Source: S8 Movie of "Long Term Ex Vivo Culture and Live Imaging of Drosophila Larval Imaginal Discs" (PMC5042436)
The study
The authors set up a culture medium and confocal imaging method for Drosophila larval imaginal discs kept outside the animal, and use it to film cell behaviour, including that of the glia of the developing eye disc (retinal basal glia). These comprise carpet, surface and wrapping glia.

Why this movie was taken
It follows one glial type, the wrapping glia, in a living disc. A mid-third-instar eye-antennal disc of genotype MZ97>H2B-RFP was dissected, embedded in low-gelling agarose and cultured at 25°C. MZ97-Gal4 drives a histone-RFP fusion, so each bright spot is the nucleus of an MZ97-positive cell, taken as wrapping glia; RFP is displayed in green. Other cells are not labelled. Single panel, from confocal z-stacks. The printed clock (h:min:s) runs from 0:00:00 to 19:48:01, about 6 min per frame if evenly spaced (calculated from the frame count). Scale bar 30 µm. Disc orientation is not labelled in the frames.

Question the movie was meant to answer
How do the number and positions of MZ97-positive nuclei change over time, where do any new ones come from, do they divide, and how do they move?

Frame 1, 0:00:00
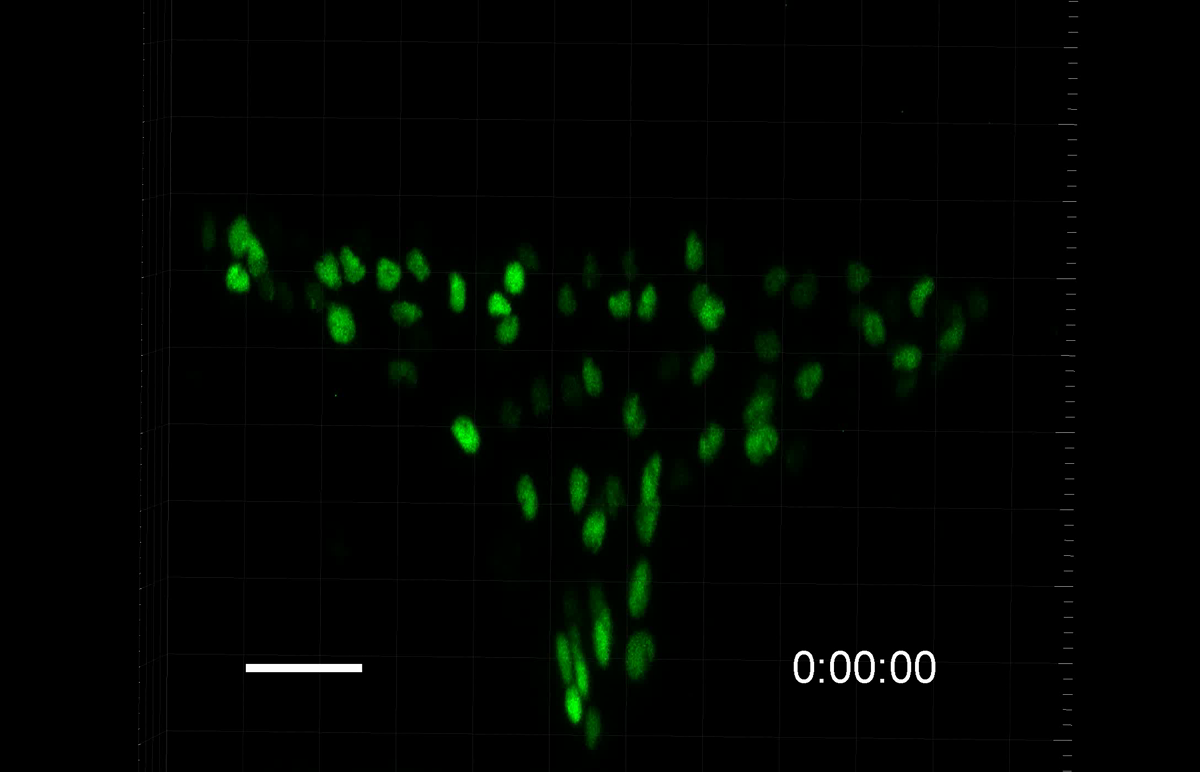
Wrapping glia have already spread across the basal side of this eye disc, and their arrangement reflects the photoreceptor axons they serve. From other work, retinal glia enter the disc through the optic stalk, and the surface glia among them proliferate and migrate both above and below the membranes of the two huge carpet cells. Only those on the axon side carry the FGF receptor Heartless, so photoreceptor Thisbe can turn them into wrapping glia, which do not divide (PMC7595039) and ensheathe axon bundles running back through the stalk to the brain.

Roughly 60 MZ97-positive nuclei form a funnel here. Rounded to oval nuclei make a broad band that is probably the anterior edge of the glial field, behind the morphogenetic furrow. Fewer lie between, and slender nuclei aligned lengthwise crowd the narrow end, as expected where axons converge into the optic stalk. That orientation is my inference, since neither axons nor stalk are labelled.

Nuclei differ greatly in brightness. The dim ones may have switched on MZ97 recently or may simply lie deeper. No condensed mitotic figure is evident, though one frame cannot exclude division. The movie will test whether new positive nuclei arise by division, by migration, or by unlabelled glia switching on the driver in place.

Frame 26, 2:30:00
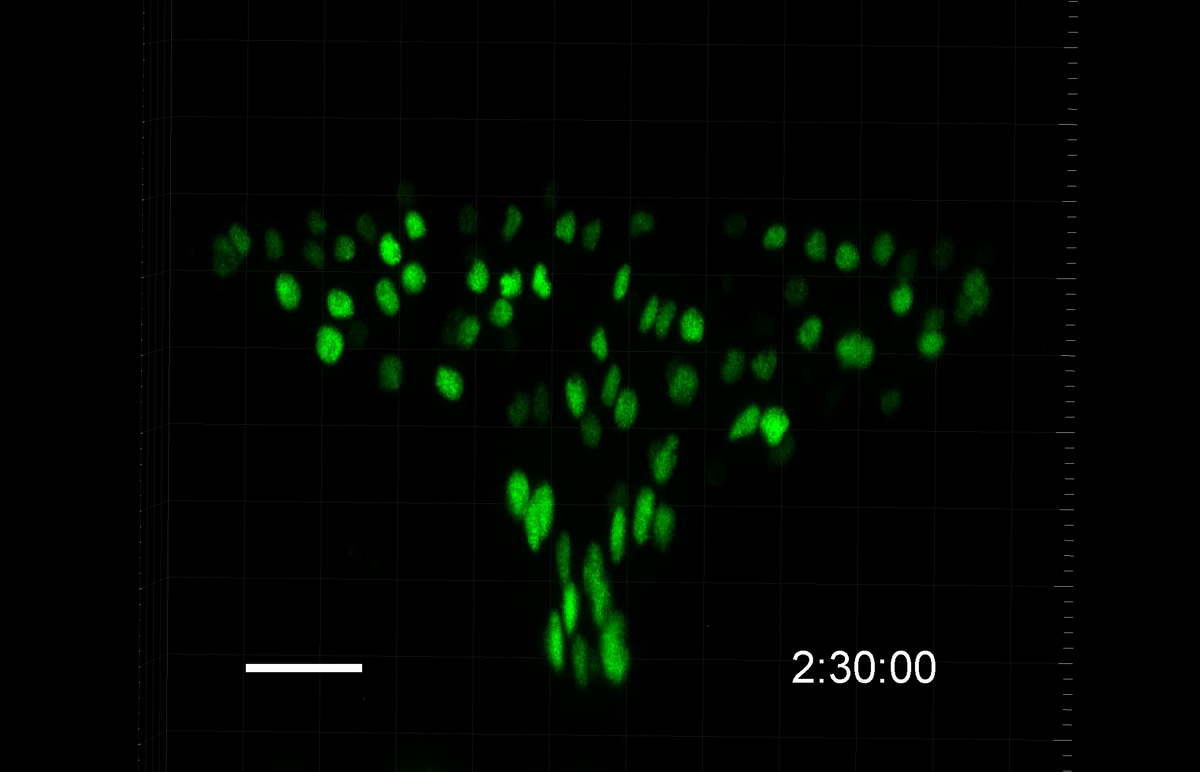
Wrapping glia are reshuffling locally while the MZ97-positive population grows. I count roughly 75 nuclei, up from about 60, and most of the gain is in the broad band, which now holds several loose rows. Dim nuclei appear along its presumed anterior edge, without a matching procession of bright nuclei arriving from the stalk. That favours local glia switching on MZ97 and accumulating H2B-RFP, although dim nuclei rising into better view would look similar. No condensed figure or clear daughter pair shows, but a brief mitosis could be missed.

Near the stalk, elongated nuclei come side by side, overlap and separate again, keeping their lengthwise alignment. They are probably sliding within glial processes along the axon bundles, so nuclear movement need not mean the whole cell migrates. A bright flank nucleus and the stalk-end group shift forward by about 10–15 µm along with the front, so some of this advance may be tissue movement rather than migration.

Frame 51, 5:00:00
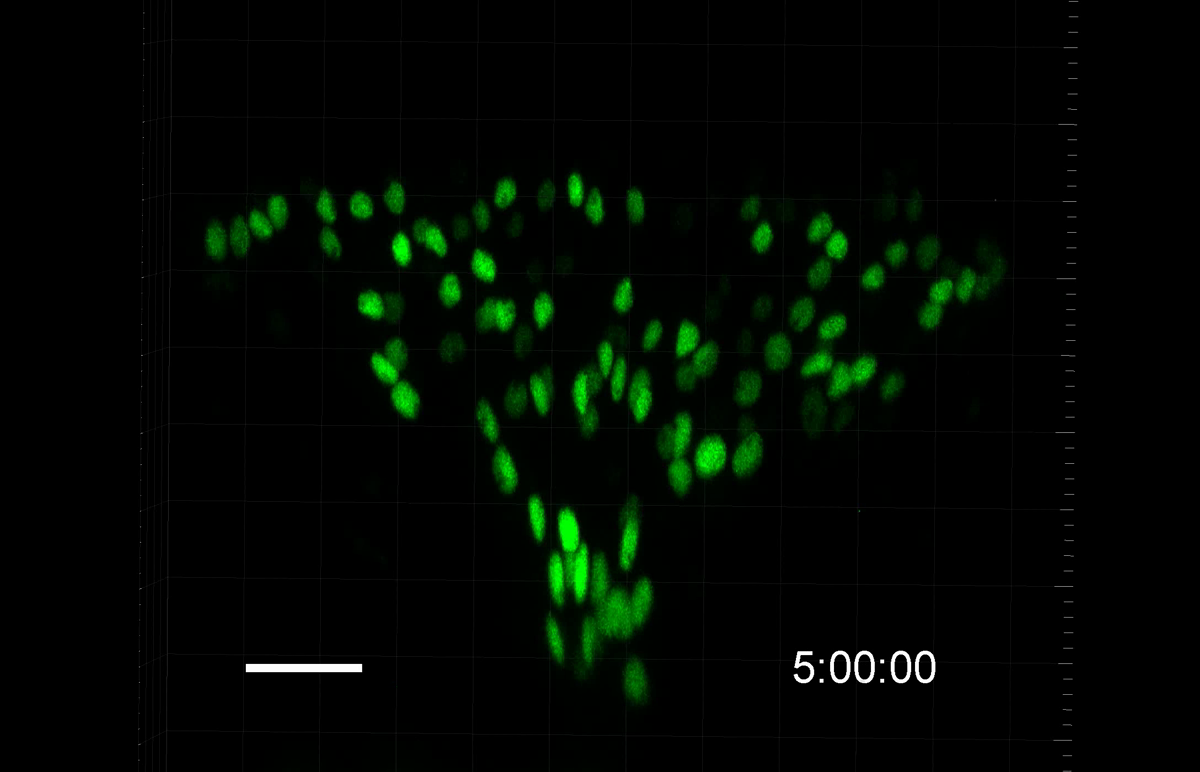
Wrapping glia are now moving their nuclei in both directions along the field while more cells join the MZ97-positive population. I count roughly 90 nuclei, up from about 75. The front row edges forward by only about 5 µm, yet nuclei on both flanks travel back and inward, about 15–20 µm on one side. That flank's rear corner empties, and a file of elongated nuclei now leads toward the presumed stalk. Opposed movements cannot come from whole-disc drift, so the earlier suggestion of tissue movement now carries less weight. The nuclei are probably being pulled within glial processes along converging axon bundles, though whole-cell migration would look similar.

New dim nuclei appear at the front and also within the field, while several previously dim front nuclei are brighter. This fits glia switching on the driver in place and accumulating H2B-RFP, with depth changes as an alternative. Close pairs form repeatedly, but mobile nuclei also meet and part, so I cannot call any pair a division.

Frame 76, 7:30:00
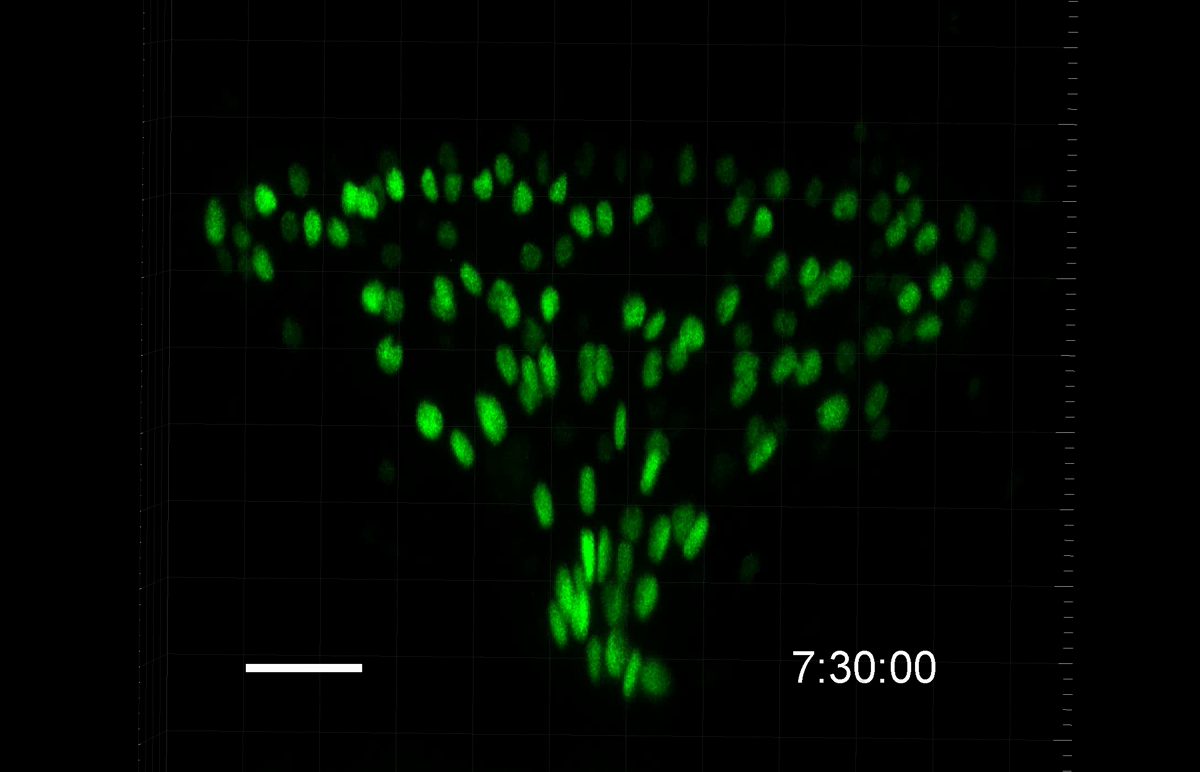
Wrapping glia are sending nuclei from the rear of one flank into the converging funnel while their MZ97-positive population keeps growing, from roughly 90 to about 110. The large rounded nuclei that sat just outside the presumed stalk mouth at 5:00 linger there, then move about 30 µm inward and rearward, mostly between 5:48 and 6:42. They become more elongated as they join the crowded neck. Such a burst, with neighbours lagging, suggests episodic transport, probably motor-driven pulling within glial processes or whole-cell migration along axons. Some nuclei in the neck later shift slightly forward, so the movement is not strictly one-way.

At the front, a row of dim nuclei appears just ahead of brighter ones, and more dim nuclei appear on the outer flanks. No stream from the stalk supplies them, strengthening the case for local glia switching on MZ97, though depth changes could contribute. A bright doublet on the opposite flank at 7:06 separates by 7:30, but nuclei had been converging there and no condensed figure is visible, so division remains unproven.

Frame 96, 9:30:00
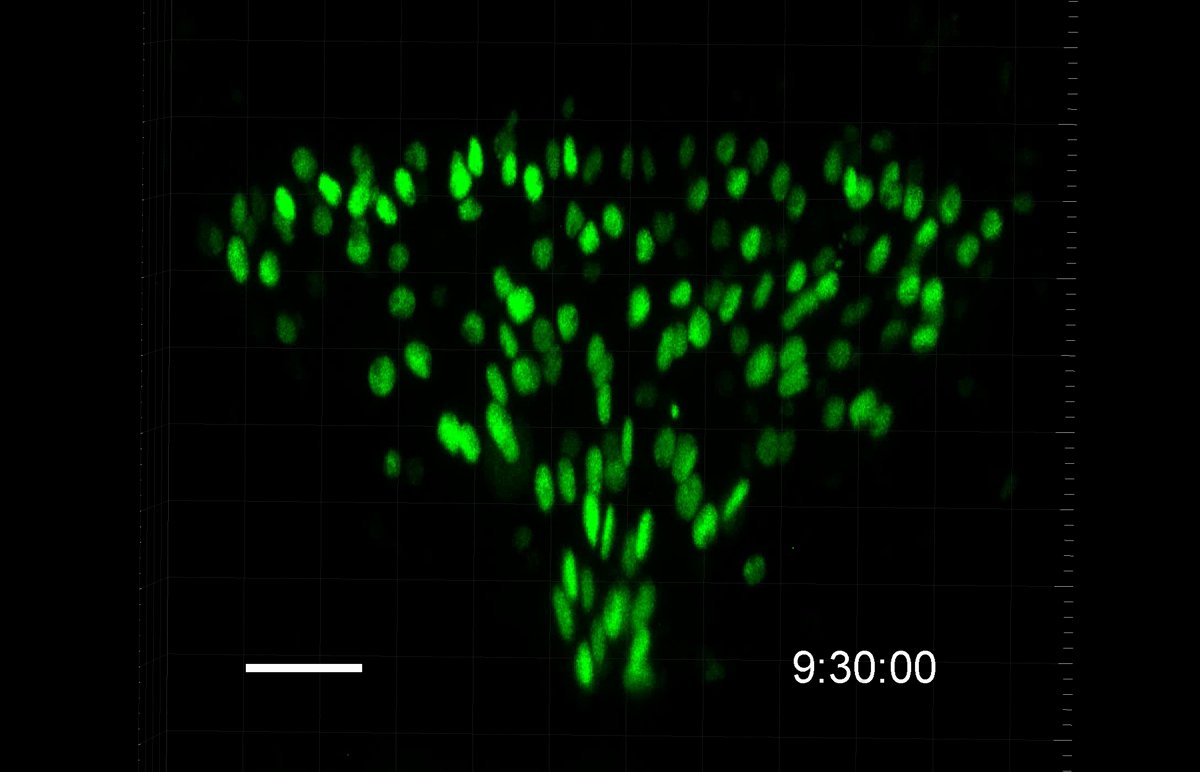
Wrapping glia keep joining the MZ97-positive population, roughly 110 to 130 nuclei, and some gain reporter where they already sit. A dim nucleus just outside the presumed stalk mouth and another behind the sparser flank both brighten with little displacement. The crowded neck keeps about 15 nuclei, so nothing suggests net supply through the stalk. In-place MZ97 activation remains the best explanation, though depth changes could contribute.

A much broader, very faint nucleus also emerges behind the rear of the sparser flank. It is barely detectable at 7:18 and its signal roughly triples by 9:30 without it moving. Its size and posterior position suggest one of the two carpet glia, perhaps switching on MZ97 weakly, so not every positive nucleus need be wrapping glia.

Nuclear traffic is now mostly short-range. The large nuclei at the rear of that flank shift inward by only about 5 µm, and two that were separate now overlap. This doublet therefore forms by meeting, not division. Farther forward, neighbours appear to jump 10–15 µm within about 25 minutes, consistent with episodic pulling.

A compact bright body about 2–3 µm across appears beside a nucleus near the midline around 8:48 and persists, and tiny specks lie in the opposite flank at 9:30. These are probably chromatin fragments from dying cells; they are too small for a convincing mitotic figure.

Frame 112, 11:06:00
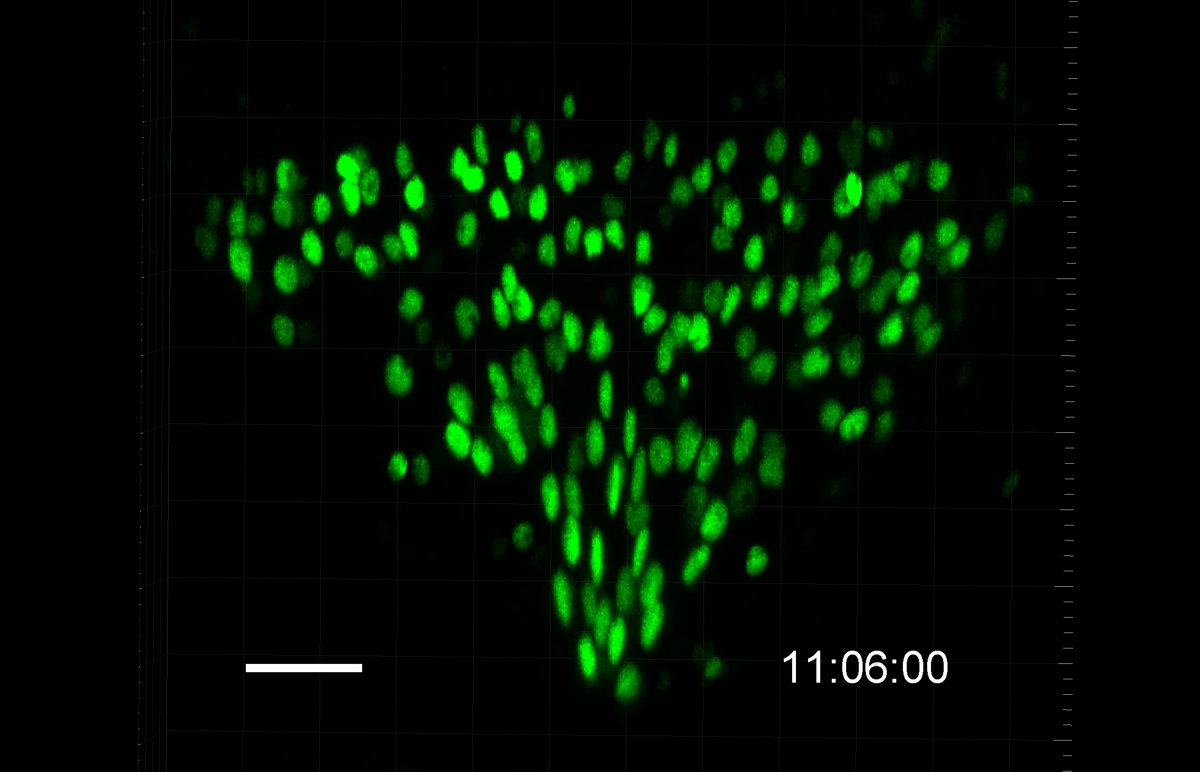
Wrapping glia are shuttling nuclei back and forth, which shows that this traffic is not simply a one-way flow into the stalk. On the flank outside the presumed stalk mouth, one nucleus apparently joins the rear doublet by 9:48, returns about 15 µm outward and forward by 10:36, then rejoins it by 11:06. The shifting counts support this, though neighbours could have swapped places. Such quick reversals favour nuclei moving within extended glial processes, probably by opposing microtubule motors, over steady whole-cell migration.

The MZ97-positive population grows modestly, from about 130 to 140. Isolated dim nuclei beside the neck and behind that flank brighten almost in place, again favouring local reporter accumulation. The broad faint nucleus, probably carpet glial, nearly doubles its signal over the same period. A compact, very bright oval nucleus sits near the front of the opposite flank at 11:06, but without separating daughters I cannot call it mitotic.

The tiny specks come and go, and the larger midline body drifts about 11 µm forward and dims without disappearing. This fits dying-cell debris being carried or slowly cleared, perhaps by glial engulfment.

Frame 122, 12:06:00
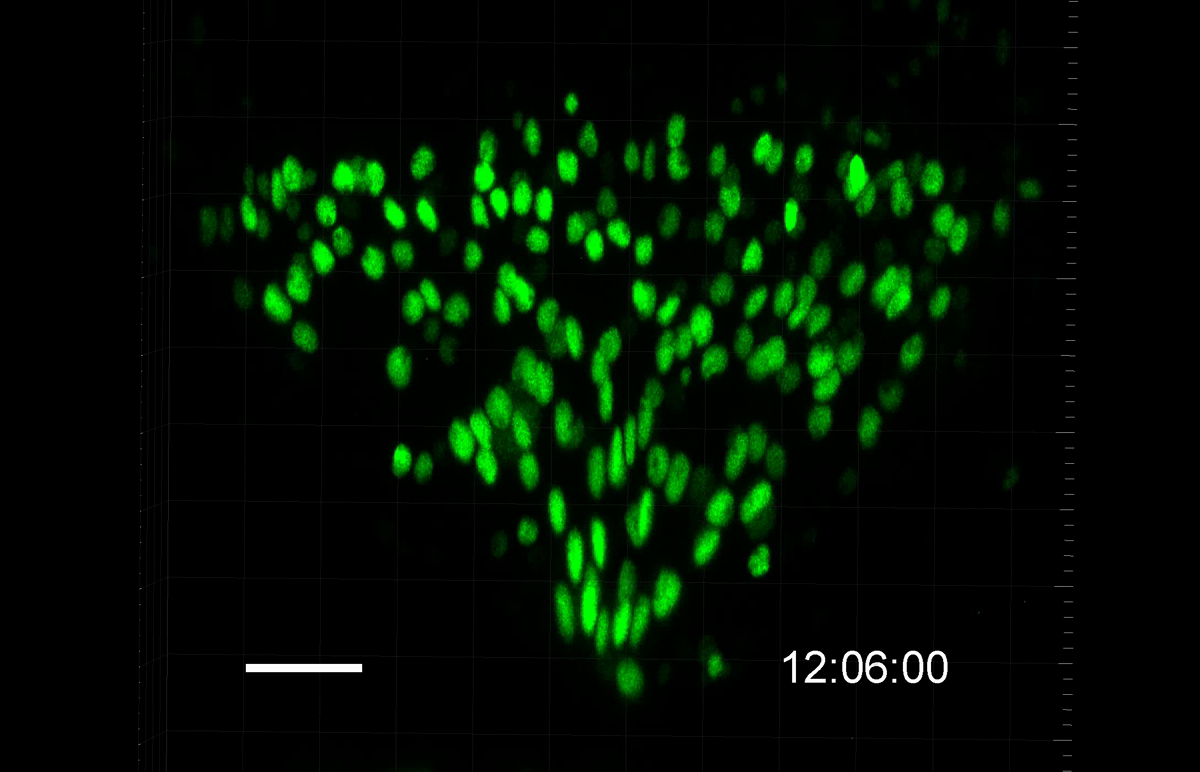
Wrapping glia of the fuller flank again move a nucleus toward the converging funnel. One from that flank's rear cluster travels about 34 µm inward and back, covering about half of it between 11:36 and 11:54. It becomes elongated and oblique, while nearby nuclei stay behind. An elongated nucleus on the funnel edge meanwhile moves about 10 µm the other way, outward and forward. That selective burst, with opposed movement close by, suggests pulling along processes or axon bundles, not tissue flow. On the sparser flank, front-side nuclei slip 10–15 µm rearward, mostly by 11:18, while the rearmost neck nuclei end slightly farther forward, so traffic remains bidirectional.

The compact bright nucleus I flagged at 11:06 stays single for the whole hour, too long for ordinary metaphase; strong reporter expression or unhealthy condensation is likelier. A neighbour also narrows and brightens without yielding daughters. At least 150 nuclei can now be separated, up from about 140, and the neck is no fuller, so recruitment continues more slowly. The dim midline body still persists.

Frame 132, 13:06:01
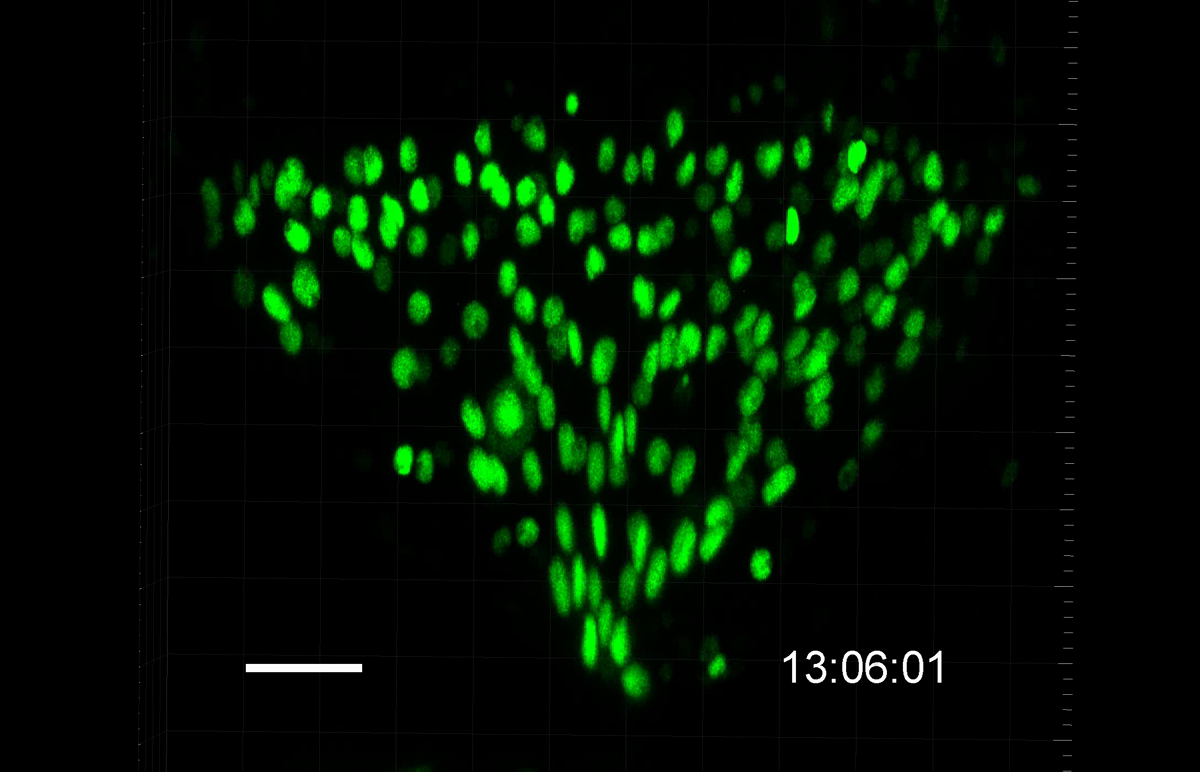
Wrapping glia of the fuller flank keep feeding nuclei toward the presumed stalk, now several in succession: an oblique file forms along that flank's edge, its leaders shifting about 5–10 µm inward or rearward. In the neck, the rearmost elongated nuclei slip up to about 10 µm rearward, mostly between 12:18 and 12:36, then hold. This again fits episodic pulling along converging axons.

On the sparser flank, smaller bright nuclei pass across the faint, diffuse nucleus, which is now easier to see and measures about 13–17 µm, roughly twice the usual diameter. It stays in place, so the bright centre at 13:06 is probably overlap, not mitosis. Its size and posterior position still suggest a carpet glial nucleus; in other work these are giant and polyploid (PMC7595039). If so, MZ97 is weakly active there.

At least 150 nuclei can be separated and the front row barely advances, but a dim nucleus just ahead of the fuller flank's front brightens almost in place. Both compact bright nuclei remain single, further weakening a mitotic reading.

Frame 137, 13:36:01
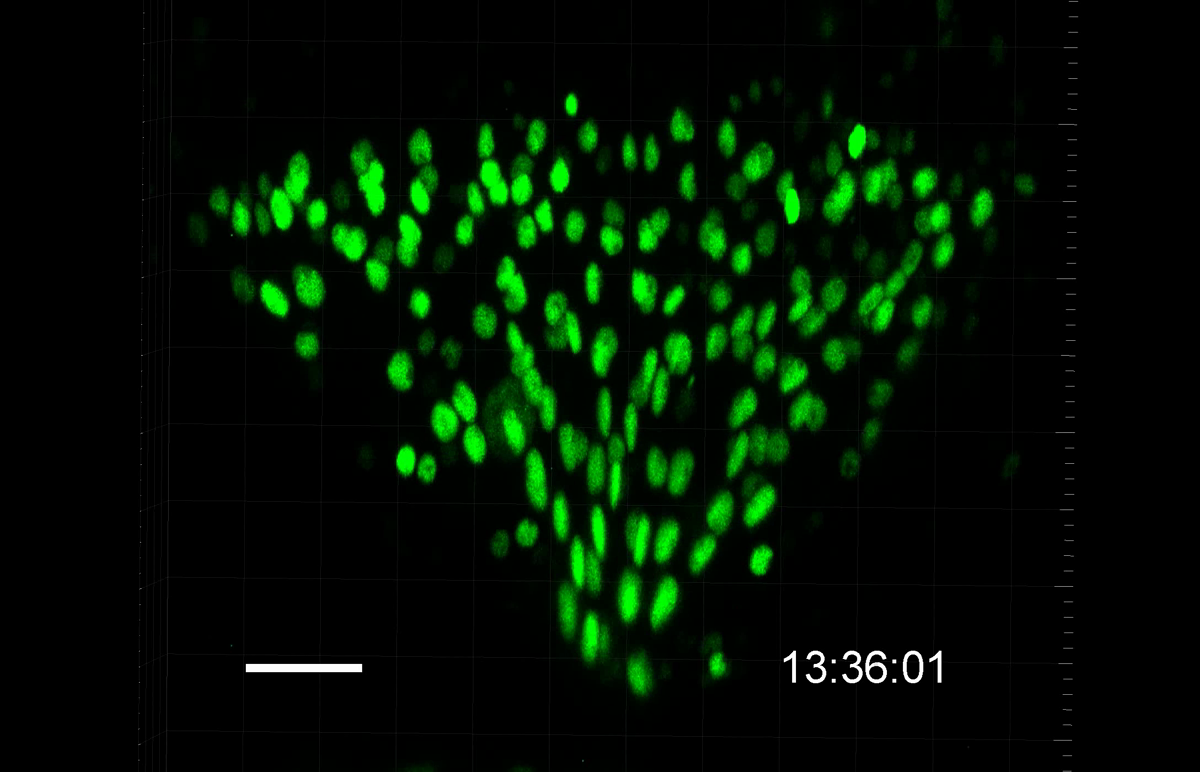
Wrapping glia keep nuclei moving in opposite directions even within the crowded neck. One elongated nucleus slides about 10 µm forward out of the rearmost group, mostly after 13:12, while a neighbour on the fuller-flank side slips rearward by a similar distance, though its identity is less certain. On the sparser flank, the rear doublet splits, and one nucleus apparently travels about 15 µm outward and forward while its partner stays closer. Opposite movements among close neighbours cannot come from tissue flow; they suggest independent transport within separate glial processes, or cells passing one another on axon bundles.

The large diffuse nucleus, probably carpet glial, stays put as its bright centre resolves by 13:24 into an ordinary oval nucleus that slides off-centre. This confirms overlap rather than mitosis, without proving the large cell's identity.

The population stays near 150. Both compact bright nuclei drift about 4–5 µm forward and remain single, so no division is evident and net recruitment remains slow or masked by overlap.

